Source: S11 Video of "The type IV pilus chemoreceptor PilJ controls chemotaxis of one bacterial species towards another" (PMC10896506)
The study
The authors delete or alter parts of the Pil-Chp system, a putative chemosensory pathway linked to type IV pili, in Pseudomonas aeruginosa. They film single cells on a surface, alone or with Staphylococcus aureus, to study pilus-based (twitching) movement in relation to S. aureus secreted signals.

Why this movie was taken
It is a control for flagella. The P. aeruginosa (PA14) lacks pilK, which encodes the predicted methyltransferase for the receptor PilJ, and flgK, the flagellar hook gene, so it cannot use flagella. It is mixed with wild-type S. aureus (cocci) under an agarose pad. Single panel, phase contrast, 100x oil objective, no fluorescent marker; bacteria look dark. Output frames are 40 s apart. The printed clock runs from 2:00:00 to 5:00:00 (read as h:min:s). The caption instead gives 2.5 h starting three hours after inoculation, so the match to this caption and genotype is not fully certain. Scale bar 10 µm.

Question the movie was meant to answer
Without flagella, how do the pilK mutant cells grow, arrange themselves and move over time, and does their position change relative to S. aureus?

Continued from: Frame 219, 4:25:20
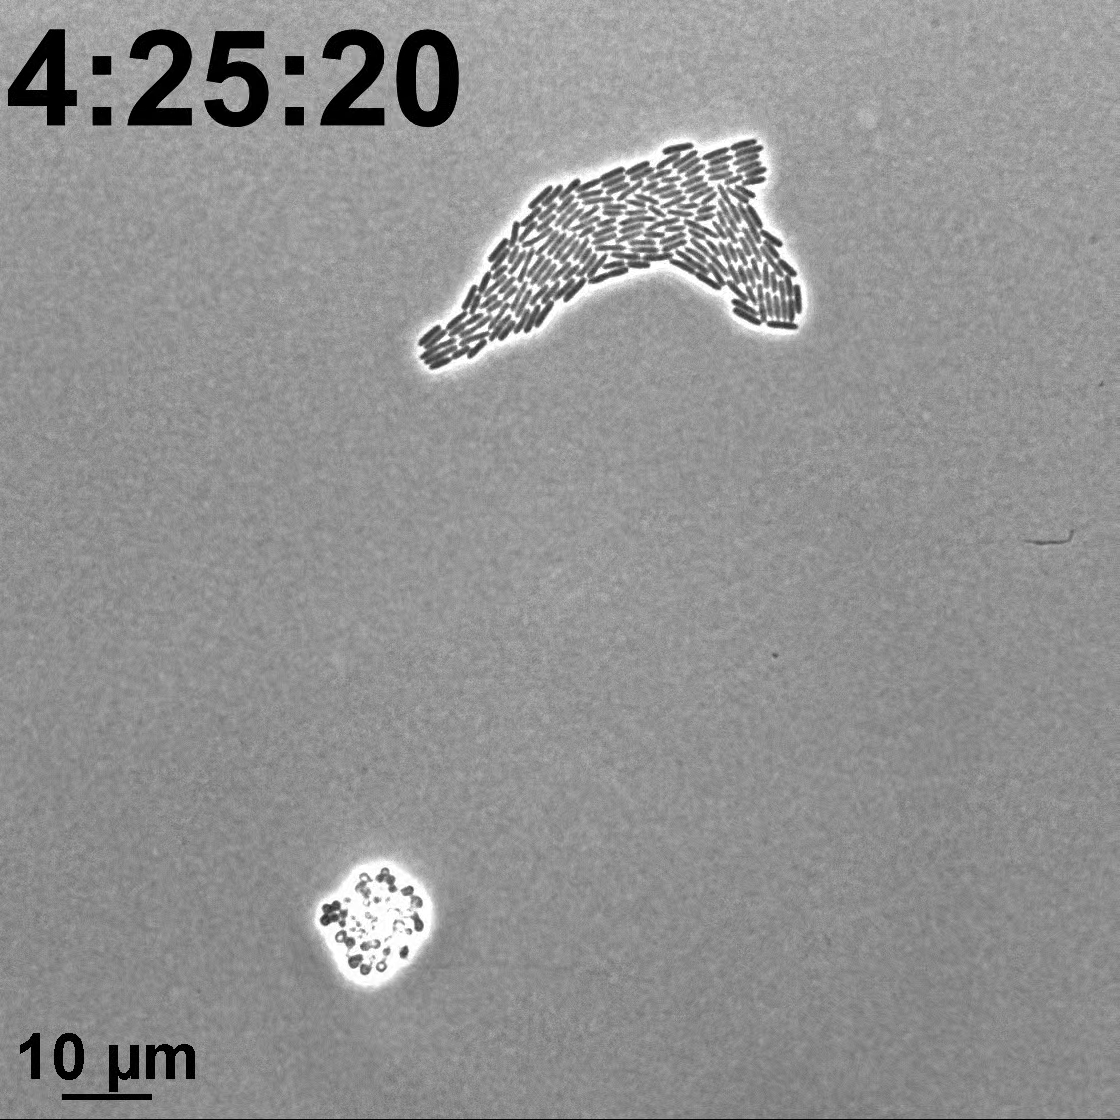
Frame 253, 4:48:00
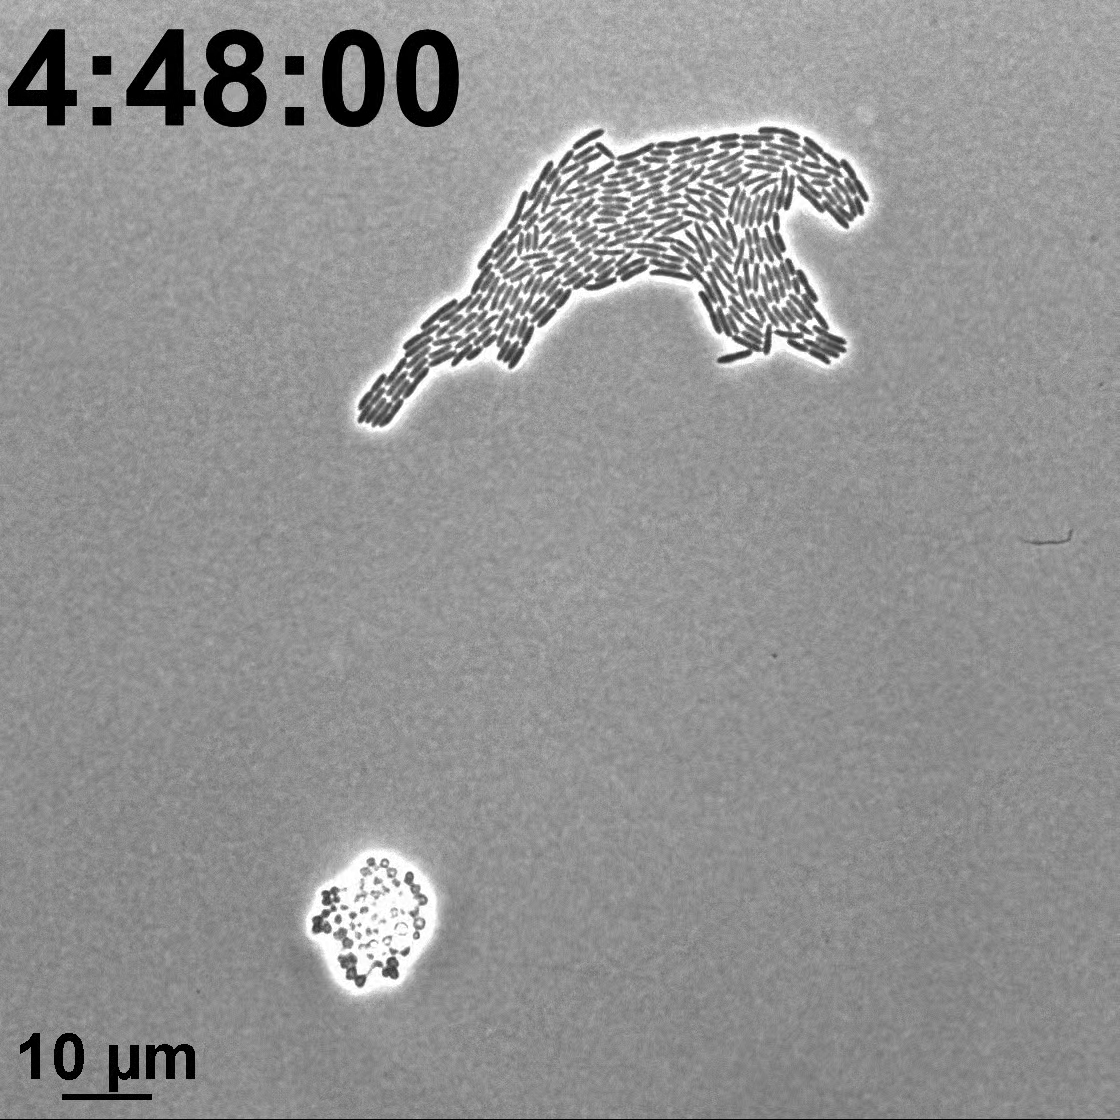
The *P. aeruginosa* rods keep growing and dividing, and the raft drives out long, slender arms while staying connected: its span between the two original arms rises from about 42 to 55 µm. The arm nearer *S. aureus* advances over 9 µm, about two-thirds of it before 4:36:40, its front rods turning steeper and forming a narrow column. The stack on the opposite flank moves even more, about 13 µm, first outward, then curling back from about 4:40. The curl begins fast, its front gaining nearly 4 µm in two minutes before slowing. Fronts growing in diverging directions favour growth pressure over attraction, although the near arm now lies only about 50 µm from the cocci.

Elongating rods probably add up their push along aligned columns, then buckle and slip when resistance or uneven growth becomes too great. The far arm's blunt tip splits, and by 4:48:00 a rod swings out nearly flat while still touching its neighbour; others jut from the upper flank, opening a small gap. Pilus pulling could help there, but no rod leaves.

The *S. aureus* cluster enlarges, with more rim cocci, supporting continued division.

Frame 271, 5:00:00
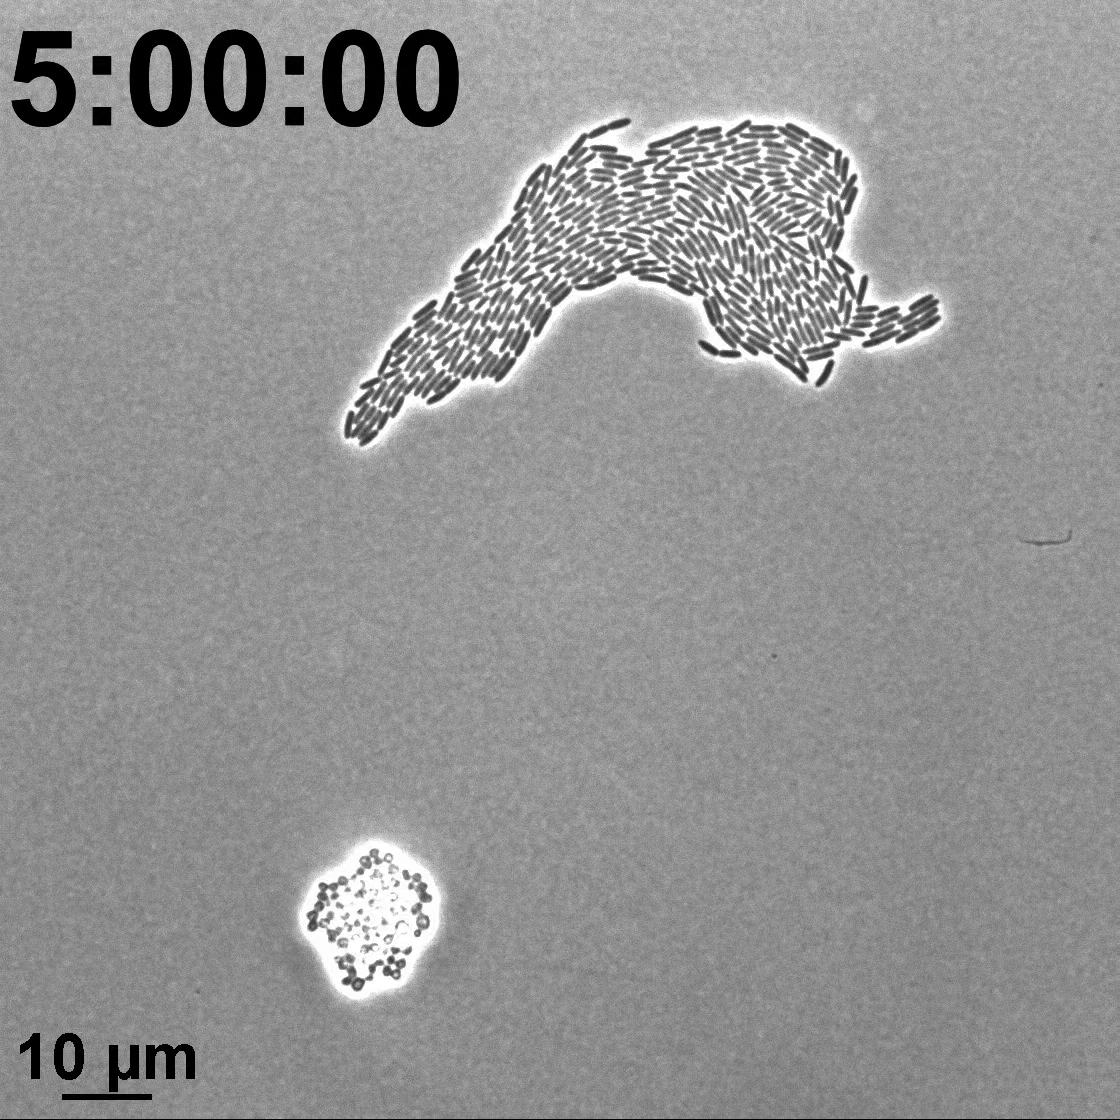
The *P. aeruginosa* rods finish as one growing colony, having closed a loop and driven out a new column away from *S. aureus*. The loop closes abruptly: at 4:52:00 the curling stack is still clear of the far arm, and by 4:52:40 it has swung inward and touched it, enclosing a gap that crowded rods nearly fill by 4:56. So fast a swing by a whole stack suggests that bending stress was released, perhaps with pilus pulling between rods. From the far arm, aligned rods extend about 11 µm, quickly at first and again after 4:56, perhaps because the closed loop blocks other outlets for growth pressure. The arm nearer the cocci gains only about 2–3 µm as its base thickens, leaving roughly 48 µm between species.

A rod on the upper flank stands slightly apart from 4:52:40 until about 4:56 before regaining contact. Beside the far arm, another rod has come free by 4:57:20; within 40-second steps it then swings through up to 40° and moves about 1.5 µm out and back. No neighbour visibly pushes it, so pilus pulling is a stronger candidate here, although it may simply wobble in a loose pocket. It does not travel away. Over three hours, growth explains the spread without sustained twitching or clear attraction, although intermittent pilus activity cannot be excluded.

The *S. aureus* rim expands, supporting continued division.

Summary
*P. aeruginosa* rods grow, divide and mostly stay in contact, so each cell's elongation pushes its neighbours. About ten rods spanning 13 µm at 2:00:00 become a colony of probably a few hundred by 5:00:00; its area grows about 37-fold, a doubling time near 35 minutes. Until about 3:02 the raft mainly lengthens at both ends, then it also widens as crowded rods slide, buckle and align. Movement is intermittent almost throughout: from about 2:22, when a dividing rod folds and its daughters snap into line, quiet spells alternate with slips, at first of about half a micrometre and later of 1–3 µm within a minute or so. Stored compression overcoming friction or adhesion is the probable cause. After 4:25, aligned columns extend in diverging directions; one curls back and closes a loop by 4:52:40, and another pushes away from *S. aureus*.

The *S. aureus* cluster enlarges slowly at first, then more than doubles in width by 5:00:00. Single cocci become joined pairs at 2:45:20 and 3:34:40, and probably near 3:20, so some are dividing. The species never touch.

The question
The movie answers this partly. It clearly shows growth into a connected, bending colony with locally aligned rods (2:00:00, 3:34:40, 4:08:40, 5:00:00). No rod travels away alone, although a few stand slightly apart at the end. The nearest front goes from about 78 to 48 µm from *S. aureus*, but other fronts advance away from it, so expansion explains the approach better than attraction. The quick slips (2:25:20, 3:59:20–4:02:40, 4:52:40) leave brief pilus pulling possible.

The paper's companion movies set limits. A movie captioned with the same genotype but "hypermotile" also starts as a raft, yet sheds groups by 3:49 and scatters into single rods, some lying against *S. aureus* by about 5:25. Loss of *pilK* and flagella therefore does not prevent travel, and this colony shows one of two behaviours. A *pilK* mutant with flagella also forms a coherent microcolony, so lacking flagella is not needed for staying together. With one colony here and an uncertain caption match, this movie cannot show why a colony stays or disperses.

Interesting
1. *P. aeruginosa* rods slip in bursts, sometimes at both ends within the same 40 seconds. This could be stick-slip release of growth stress; polar adhesion is known to make daughter rods buckle and reposition rapidly in *E. coli* (PMC5856753). Gaps left behind some rods, and a freed rod swinging back and forth after 4:57, also suggest pulling. Bursts: confident; cause: unsure. Delete *pilA* in this background, label pili, and film every second.

2. *S. aureus* develops a dark rim around a pale, ring-like centre (4:08:40, 5:00:00). Central cocci may be stacked or lost in their neighbours' phase halo, or damaged while the rim grows. The same pattern appears in companion cocultures whose clusters keep enlarging, which favours an optical cause without excluding damage. Pattern: confident; damage: low confidence. Use z-stacks and a membrane-permeability dye, with *S. aureus* alone as control.

3. The raft bends into an arch whose hollow side faces *S. aureus*, while narrow columns extend from its ends. The early bend and the alignment of rods could channel growth. A *pilK* colony filmed without *S. aureus* also sends out short columns, so columns need no cocci; whether *S. aureus* products affect the bend is unknown. Shape: confident; link to *S. aureus*: very low confidence. Compare many colonies with and without cocci against a growth-only mechanical model.

